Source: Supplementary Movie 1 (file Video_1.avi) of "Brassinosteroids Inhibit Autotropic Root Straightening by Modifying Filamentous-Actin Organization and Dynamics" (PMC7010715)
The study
The authors treat maize and barrel medic (Medicago truncatula) seedlings with the brassinosteroid epi-brassinolide (eBL) or the actin inhibitor latrunculin B, follow root bending under gravity and on a slowly rotating clinostat, and examine filamentous actin (F-actin) in fixed and living cells.

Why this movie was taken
It is the solvent control (dilute DMSO, 1 h) for a companion movie of eBL-treated cells. It shows epidermal cells next to the hook of a dark-grown M. truncatula hypocotyl expressing UBQ10:Lifeact-mGFP, which labels F-actin (green). Hypocotyls were used because growing roots move out of view. Single panel, spinning-disc confocal, 100x oil objective, one frame per second for 1 min. No clock or scale bar is visible in the frames supplied.

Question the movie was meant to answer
How does the F-actin network in these cells change, if at all, from second to second over one minute without hormone treatment?

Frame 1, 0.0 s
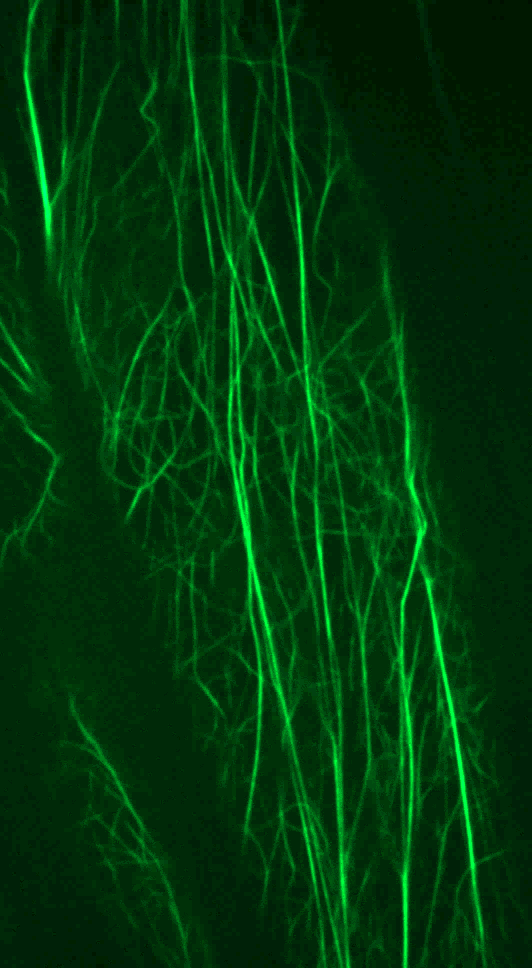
The epidermal cells beside the hook of this dark-grown hypocotyl maintain an actin network just under the plasma membrane, where the large vacuole of such cells usually confines the cytoplasm to a thin layer and a few strands. Lifeact-mGFP binds filamentous actin, so signal strength roughly reports how many filaments lie together. One elongated cell fills most of the view, with parts of its neighbours beside it.

The cell holds two arrays: thick bundles running mostly along its long axis, some merging, splitting or kinking, and a mesh of faint, thinner strands crossing between them at many angles, densest around mid-cell. In other plant cells, villins and fimbrins crosslink filaments into bundles that serve as tracks for myosin XI-driven organelle transport. Single filaments there grow by micrometres per second and are severed within tens of seconds, with ADF/cofilin contributing, so one-second sampling suits this remodelling.

With only dilute DMSO present, the coming minute sets the baseline against which eBL-treated cells will be compared. The network now looks intact and well bundled, without the fragmentation expected from an actin inhibitor. A single frame cannot show turnover; I would guess that the fine mesh will change fastest while the thick bundles mostly persist. Lifeact itself can slow actin turnover somewhat.

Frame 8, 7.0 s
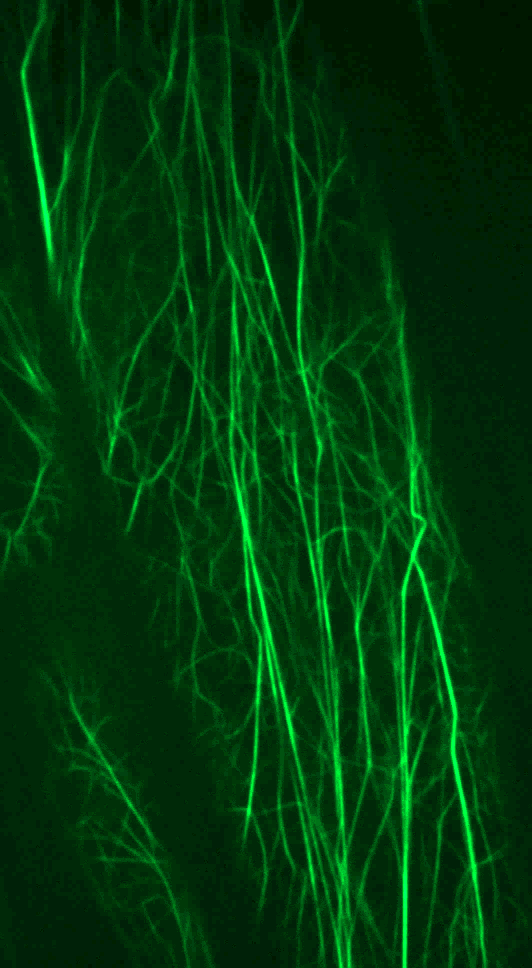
The actin network is reshaping within seconds, and its thick bundles are moving as well as its fine mesh. The bundle along the cell's outer flank, nearly straight at first, bows sideways by about 4 s and kinks most sharply at 6 s, turning by roughly 20 degrees; by 7 s the bend is already easing, without a break. Its upper end now looks joined to the neighbouring kinked bundle, whose own mid-cell bend, present from the start, sharpens into a step between 5 and 7 s. Bending without loss of signal suggests force on intact bundles, probably from myosin pulling on filaments or cargo, or from streaming cytoplasm. Myosin XI generates forces that buckle filaments in other plant cells (PMC13280191).

Between the main bundles, a thin strand grows steadily brighter, consistent with filaments being gathered into it, though movement into focus could add to this. The looped mesh on the opposite flank thins out, while an arched strand becomes clearer at mid-cell. My earlier guess holds only in part: most thick bundles persist, but they are not static. This mobility belongs to the untreated baseline.

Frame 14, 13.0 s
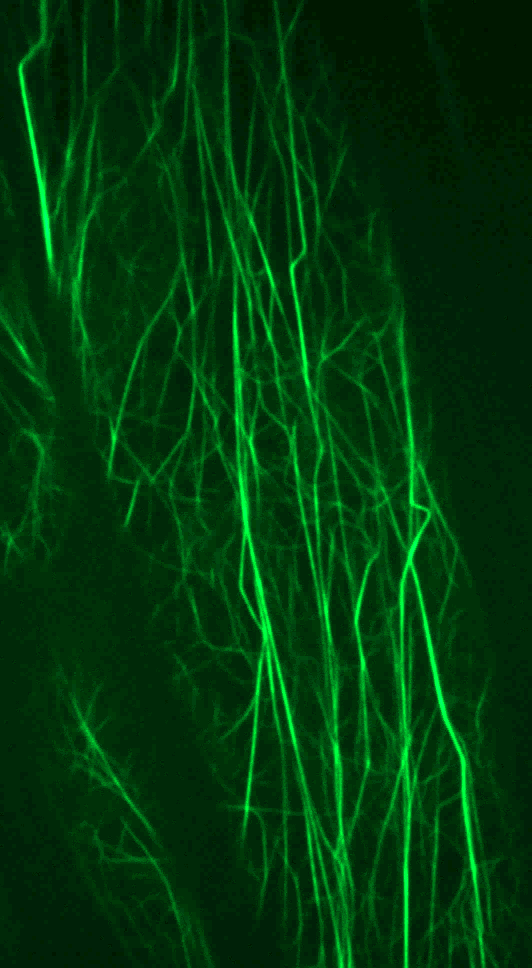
The main bundles keep bending and straightening while staying continuous, so the untreated network moves without coming apart. Toward its lower end, the outer-flank bundle loses one bend and is nearly straight by about 10 s, then bends again slightly farther along by 12 to 13 s; its sharp mid-cell kink persists and widens. Another long bundle, in the upper half of the cell, goes from a gentle curve to an abrupt kink between about 10 and 12 s. A side strand also bows away from the central bundle while remaining joined to it. Such local, reversible bending fits brief myosin or cargo forces on bundles held at crosslinks or anchors, better than drift of the whole cell.

The mesh turns over faster: the arched mid-cell strand fades by about 12 s, leaving a hooked strand beside its former path. Disassembly or severing could explain this, as could movement out of focus or absorption into a bundle.

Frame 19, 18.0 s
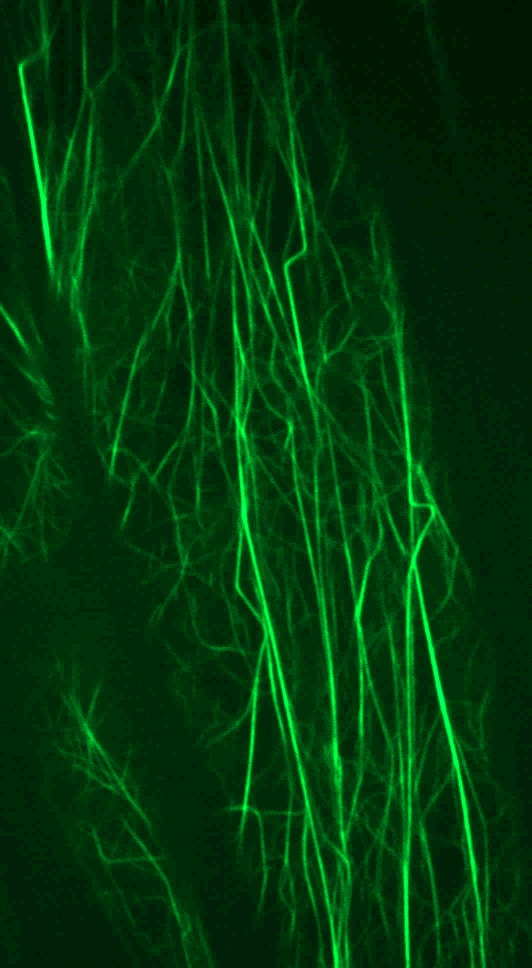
The bundles are relaxing in one place while holding their kinks in others, so the forces on them act locally. The outer-flank bundle's lower bend keeps its corner until about 15 s, then slips slightly down the cell, becomes shallower, and is almost gone by 18 s without a visible break. A thin strand meeting it from the side near the corner fades over the same seconds. Probably a tether or motor pull was released, letting the stiff bundle straighten. The same bundle's mid-cell kink persists, although faint straight strands already span the gap beside it, and the upper bundle's kink steps slightly farther sideways, which suggests sustained load or anchoring there.

A fine diagonal strand, already reaching from the bundle just inward of the outer flank to the next longitudinal bundle at 13 to 14 s, brightens and straightens by 16 s. Its upper attachment climbs toward the bend above it by 17 to 18 s, as expected if filaments peel away from the bundle they ran along; growth or a strand moving into focus could contribute. Most thick bundles keep their connections, so remodelling remains mainly bending and fine-strand turnover.

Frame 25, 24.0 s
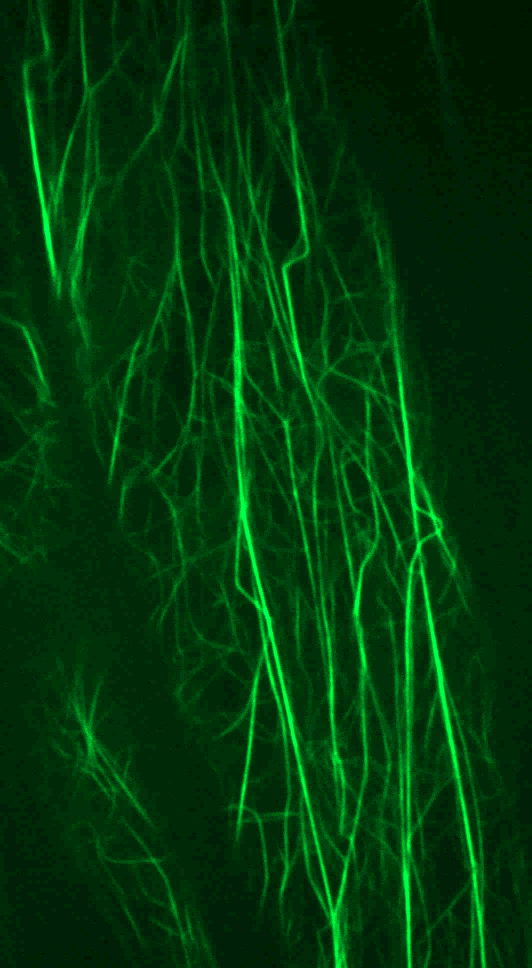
The outer-flank bundle is now rearranging its connections as well as its shape. Its long-lived mid-cell kink keeps its corner until about 20 s, but the faint straight path already spanning the gap beside it brightens steadily from about 19 s, and the sideways loop stays behind as a narrower, thinner branch by 24 s. The upper bundle now runs almost directly into the lower diagonal bundle, and the loop leads mainly into the neighbouring longitudinal one. Because thin strands were in place before the switch, filaments probably slid out of the loop and joined them once some crosslinks gave way; new growth along the path, or a second bundle moving into focus, could look similar. The upper bundle's kink barely moves, so load or anchoring persists there.

Near the cell's lower end, the bundle just inward of the outer flank becomes traceable into the central bundle by 23 to 24 s, forming a sharp fork. This resembles zippering, the lateral joining of filaments seen in other plant cells. Mid-cell, a fine hairpin strand becomes clearer from 22 s.

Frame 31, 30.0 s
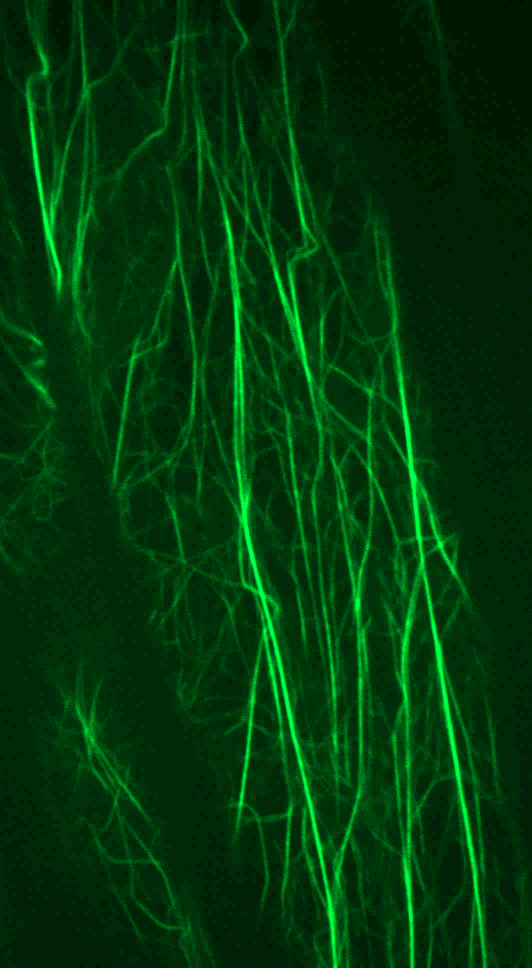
The outer-flank bundle completes its switch to the straight path. The side loop narrows through 26 to 28 s, and by 30 s it is a few thin strands beside one continuous bright bundle, as expected if filaments were handed over from the loop to the strands that already bridged it. The neighbouring longitudinal bundle, which met the loop at a sharp corner, loses that corner and dims near it after 28 s. Filaments probably slid into the main bundle or were lost by severing and disassembly; Lifeact signal cannot separate these.

Elsewhere bending increases: the upper bundle's kink sharpens into a small fold by 29 to 30 s, a bundle near the cell's top develops a new kink, and a bundle in the adjacent cell folds at a corner by 25 to 26 s and crumples into a zigzag by 28 to 29 s. Such buckling fits compression, probably from myosin-driven sliding. The mid-cell hairpin opens and disappears by about 27 to 28 s, so that fine structure lasted only seconds, while most thick bundles persist.

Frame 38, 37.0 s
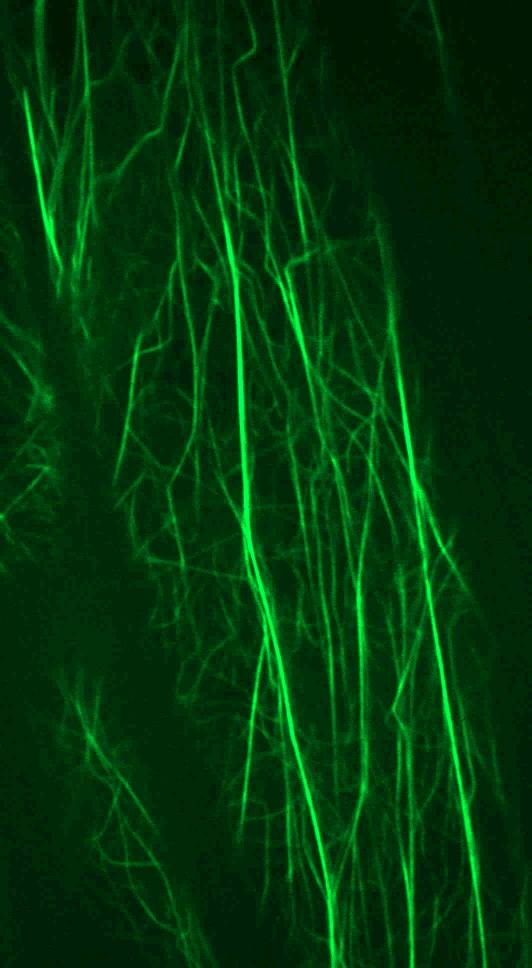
The strained bundles now resolve their bends in different ways, and one begins to change partners. The upper bundle's fold opens sideways through 34 to 35 s and loses its outer corner; by 36 to 37 s the arm rising from its lower segment runs on as a faint crosswise strand toward the outer flank, and the upper segment still meets that arm from the side, but through a dimmer stretch. The connection is therefore thinning, not visibly broken. Cofilin severs bent filament regions more efficiently (PMC10111394), so partial severing at the fold is plausible, but slipping crosslinks or a small focus shift would also fit.

The central bundle instead consolidates. Its two parallel strands above mid-cell draw into one brighter line by about 34 s, supporting zippering, while a small side loop rounds out at 31 to 32 s, collapses by 34 s and lies nearly flush by 37 s, probably pulled straight. Just inward of the outer flank, the lower bundle kinks from 31 s and dims and splays above the kink. Bundling and unbundling thus run side by side in the untreated cell.

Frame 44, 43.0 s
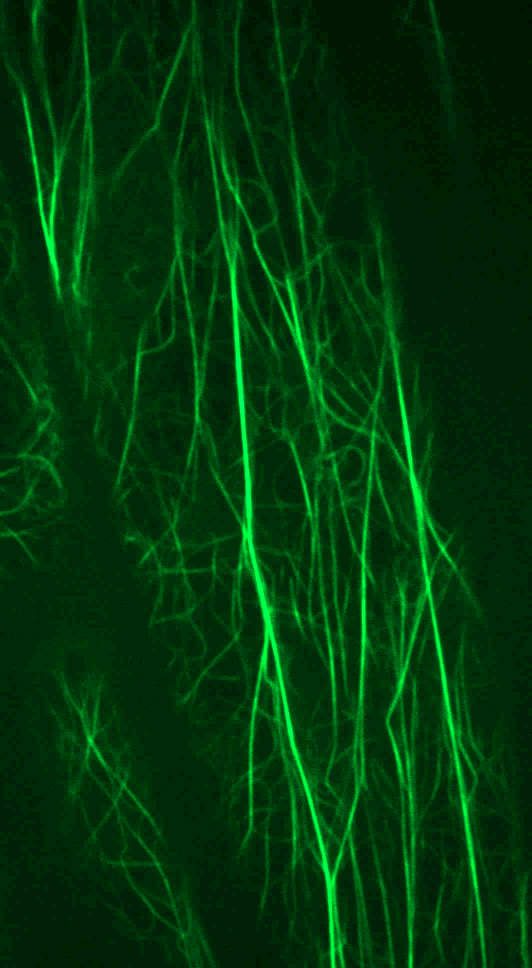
The cell is rebuilding bundle connections as others weaken. The upper segment and the arm joining it to the lower diagonal bundle both dim from about 38 s, while a thin strand that ran up beside that lower bundle toward the central bundle straightens, brightens from about 40 s and is nearly continuous by 43 s. Filaments were probably recruited along this existing strand, though a focus shift could contribute. The crosswise strand to the outer flank is faint but not lost. The central bundle's paired strands below mid-cell also draw into one line, again consistent with zippering.

Just inward of the outer flank, the splayed filaments above the kink gather into a brighter arm, so that unbundling was partly reversible. The kink near the cell's top straightens by 42 to 43 s, and the side strand of the outer-flank bundle closes against it from above between 40 and 43 s, so their branch point slips down the cell. Small rings form in the mesh, while a ring in the adjacent cell opens into an arch by 42 to 43 s. Local loading and release therefore continue without net loss of the network.

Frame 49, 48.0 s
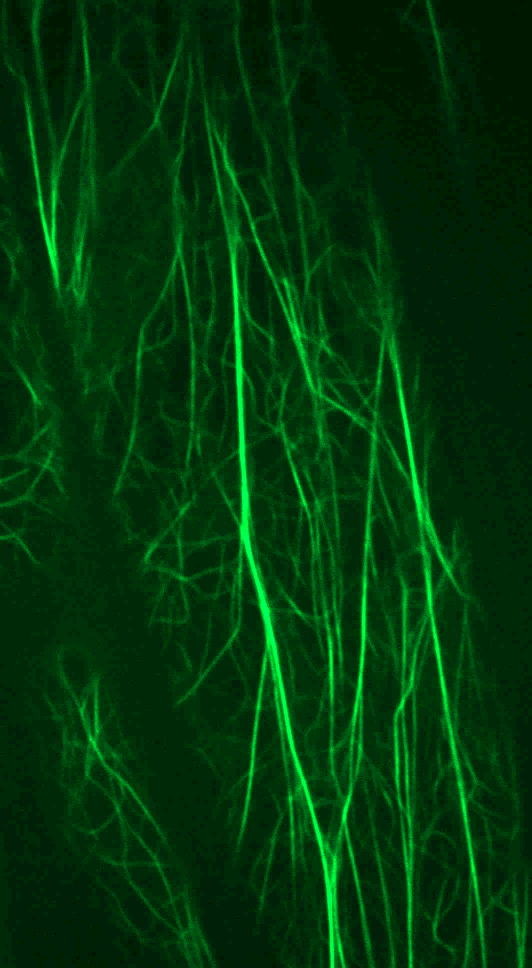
The untreated network is now mainly releasing bends. The lower fork's side arm loses its corner between about 45 and 48 s and runs smoothly into the central bundle, while the hooked branch just above it straightens. Inward of the outer flank, the persistent kink becomes shallower by 47 to 48 s as its upper arm dims. Elastic recoil after motors or crosslinks let go could explain this, as could a pull along the bundles.

Bundling continues too. A thin strand crossing the longitudinal bundle at mid-cell meets it as a short hook at 45 s, then is no longer separate at 46 s, probably through zippering, though severing or loss of focus remains possible. The outer-flank bundle's side strand also swings in toward it at 45 to 46 s. Higher up, the diagonal bundle straightens. The crosswise strand to the outer flank is clearest at 44 to 46 s, but by 47 to 48 s it leads mainly into the dimming upper bundle, which now runs straight past its old fold, and no longer into the lower diagonal one: the fold has ended in an exchange of partners.

The small mid-cell ring is gone within a few seconds, and the adjacent cell's curled strands open out. Curling in the fine mesh is therefore transient as well.

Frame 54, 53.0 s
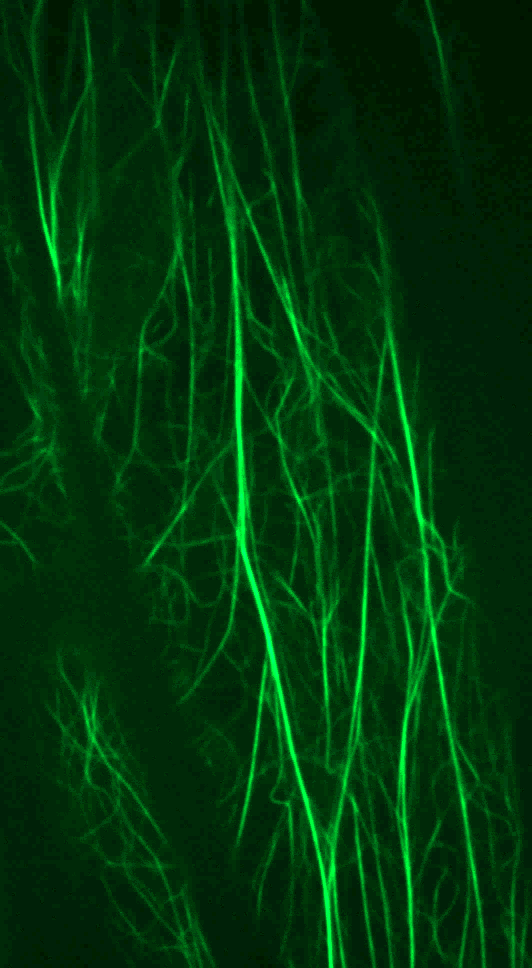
Zippering now dominates just inward of the outer flank. The kinked bundle there ran as two closely spaced parallel strands at 48 to 49 s; from 50 s its corner rounds off, and by 52 to 53 s the strands have largely drawn into one brighter, smoothly curved line. The gain in Lifeact signal as the strands close up fits crosslinkers such as villin or fimbrin joining existing filaments, with the stiffer bundle probably helping to straighten the bend.

Mid-cell, an oblique strand joins the longitudinal bundle in a Y by 52 to 53 s, and on the opposite flank a patchy strand becomes a straight, continuous link toward the central bundle. Recruitment of filaments or tension could explain the link, as could a focus shift.

Bending persists in thinner strands: one beside the lower fork curls into a hook from 51 s, and the outer-flank side branch sharpens into an elbow. The thickest bundles barely move.

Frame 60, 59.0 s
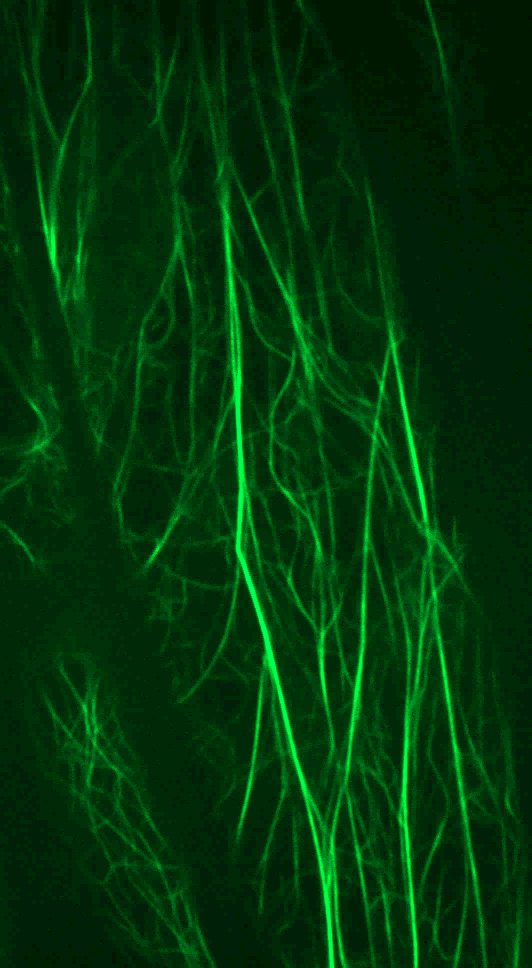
The balance shifts from zippering toward separation, so bundling in this untreated cell is readily reversible. The central bundle, drawn into one line earlier, shows two strands again in its upper half from about 55 s, and its gentle mid-cell bend sharpens to a corner by 56 s that holds to 59 s. Even the thickest bundle therefore bends within seconds. The diagonal bundle dims after 56 s and frays into several thin strands, and filaments inward of the outer flank spread into parallel lines. Crosslinkers probably unbind under motor or tension forces; severing or a focus shift could contribute to the dimming.

Other changes oppose this. The outer-flank side branch loses its elbow between 55 and 57 s, the hook beside the lower fork disappears, and in the neighbouring cell a fork closes upward, consistent with zippering.

Over the minute, the solvent-control network persists while its bends, junctions and fine strands change continually. Whether eBL alters this requires the companion movie.

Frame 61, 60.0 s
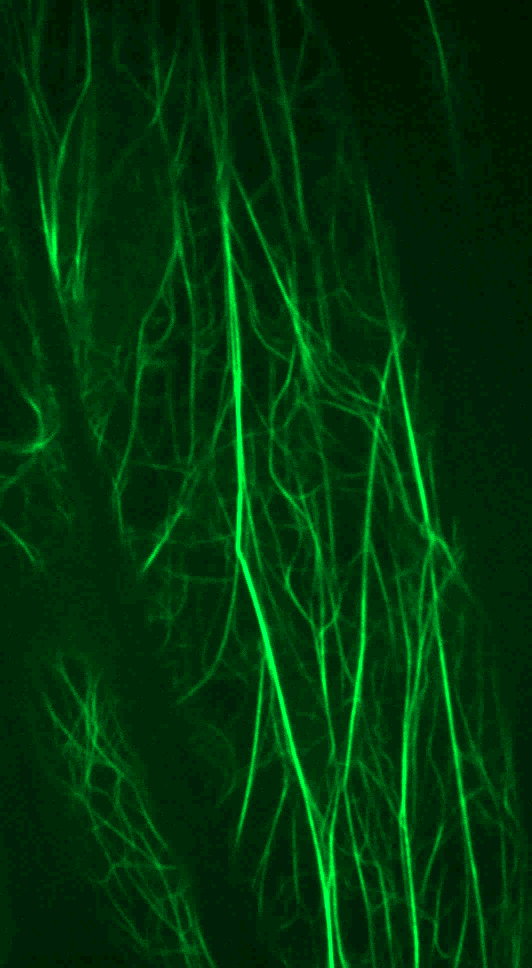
Over this last second the thick bundles hold their shape while thinner strands keep bending, so the cell ends the minute still remodelling. The central bundle keeps its mid-cell corner and the paired strands above it, which makes that bend a held state rather than flicker; load or anchoring there probably persists.

The oblique strand running down to the outer-flank junction goes from nearly straight to bowed, and one arm of the small mid-cell fork curves, as expected if motors push or pull flexible filaments held at their ends. A short branch on the wavy strand beside the central bundle, already faintly present, now curves away from it more clearly. It could be bending under load or partly peeling away, and one frame cannot separate these.

In the neighbouring cell, the radiating strands look fewer around a clearer hook, perhaps through bundling or loss of focus. The solvent control thus shows no sign of slowing or collapse.

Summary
The epidermal cell's cortical F-actin network keeps its overall layout while its parts are continually bent, joined and separated. Lifeact-mGFP shows long bundles running mostly lengthwise, with a finer mesh between them. Known partners in other plant cells suggest the mechanism: villins and fimbrins hold bundles together, myosin XI loads them (PMC13280191), and ADF/cofilin helps sever filaments. None is labelled here.

The outer-flank bundle carried two separate bends. A lower kink formed at 4 s, peaked at 6 s, relaxed by 10 s, returned farther along at 12 s and was almost gone by 18 s. A mid-cell bend, present from the start, sharpened at 5 to 7 s; thin straight strands spanned it from about 10 to 12 s, brightened from 19 s and had replaced it by 30 s. The upper bundle kinked at 10 to 12 s, folded by 30 s and opened at 34 to 37 s; the link between its two segments then faded through the 40s, while the central bundle's strands drew together. Connections re-formed around 40 to 45 s, and zippering inward of the outer flank peaked at 50 to 53 s. From about 55 s the central bundle showed separate strands again and took a held corner, while the diagonal bundle frayed. Most fine hairpins and rings lasted only seconds.

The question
Without hormone, the F-actin network changes visibly almost every second, without fragmenting or collapsing. The similarity (correlation) of the pattern is about 0.93 between frames 1 s apart, 0.6 at 10 s and 0.25 at 60 s, allowing for small whole-field shifts; total signal falls only about 3%. Thick bundles mostly persist for tens of seconds but bend, slip and switch partners; thin strands appear, curl and vanish within seconds. The frames at 0, 18, 37, 48 and 60 s show both the lasting layout and the altered connections, and 20 to 30 s shows one switch in detail.

The movie answers clearly that the network is dynamic, but only partly how. One optical plane cannot separate growth, severing or bundling from focus shifts. The same similarity measure in the companion eBL movie is close (about 0.94, 0.65 and 0.17), but it is coarse and there is one field per treatment, so neither a typical rate nor an eBL effect, or its absence, can be read from it.

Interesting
First, sharp corners form on otherwise straight bundles, as at 18 and 60 s. They may mark anchors or local motor forces. I am confident of the corners, but not of their cause. Imaging organelles or membrane-contact proteins such as NET3C alongside actin, with and without myosin inhibition or loss, would test this.

Second, strong bends ended in an exchange of partners. The outer-flank loop was bypassed by thin strands already lying across it (20 to 30 s). At the upper fold, the lower segment gained a brighter link toward the central bundle (40 to 43 s) while the upper segment dimmed and came to run straight past its old fold (by 47 to 48 s). Existing thin strands may therefore act as templates for new bundles; my confidence is moderate for the exchange and low for whether crosslink release or severing drives it. Fast z-stacks, with ADF or villin disrupted, could distinguish these.

Third, the longitudinal bundle between the central and inner-flank bundles loses about a third of its peak mid-cell signal between 8 and 28 s and stays dimmer, while the central bundle stays bright and the average signal between them hardly changes. Bleaching is therefore an unlikely cause; filaments may have spread among neighbouring strands, though focus could contribute. My confidence is low. Z-stacks and longer recordings would test it.

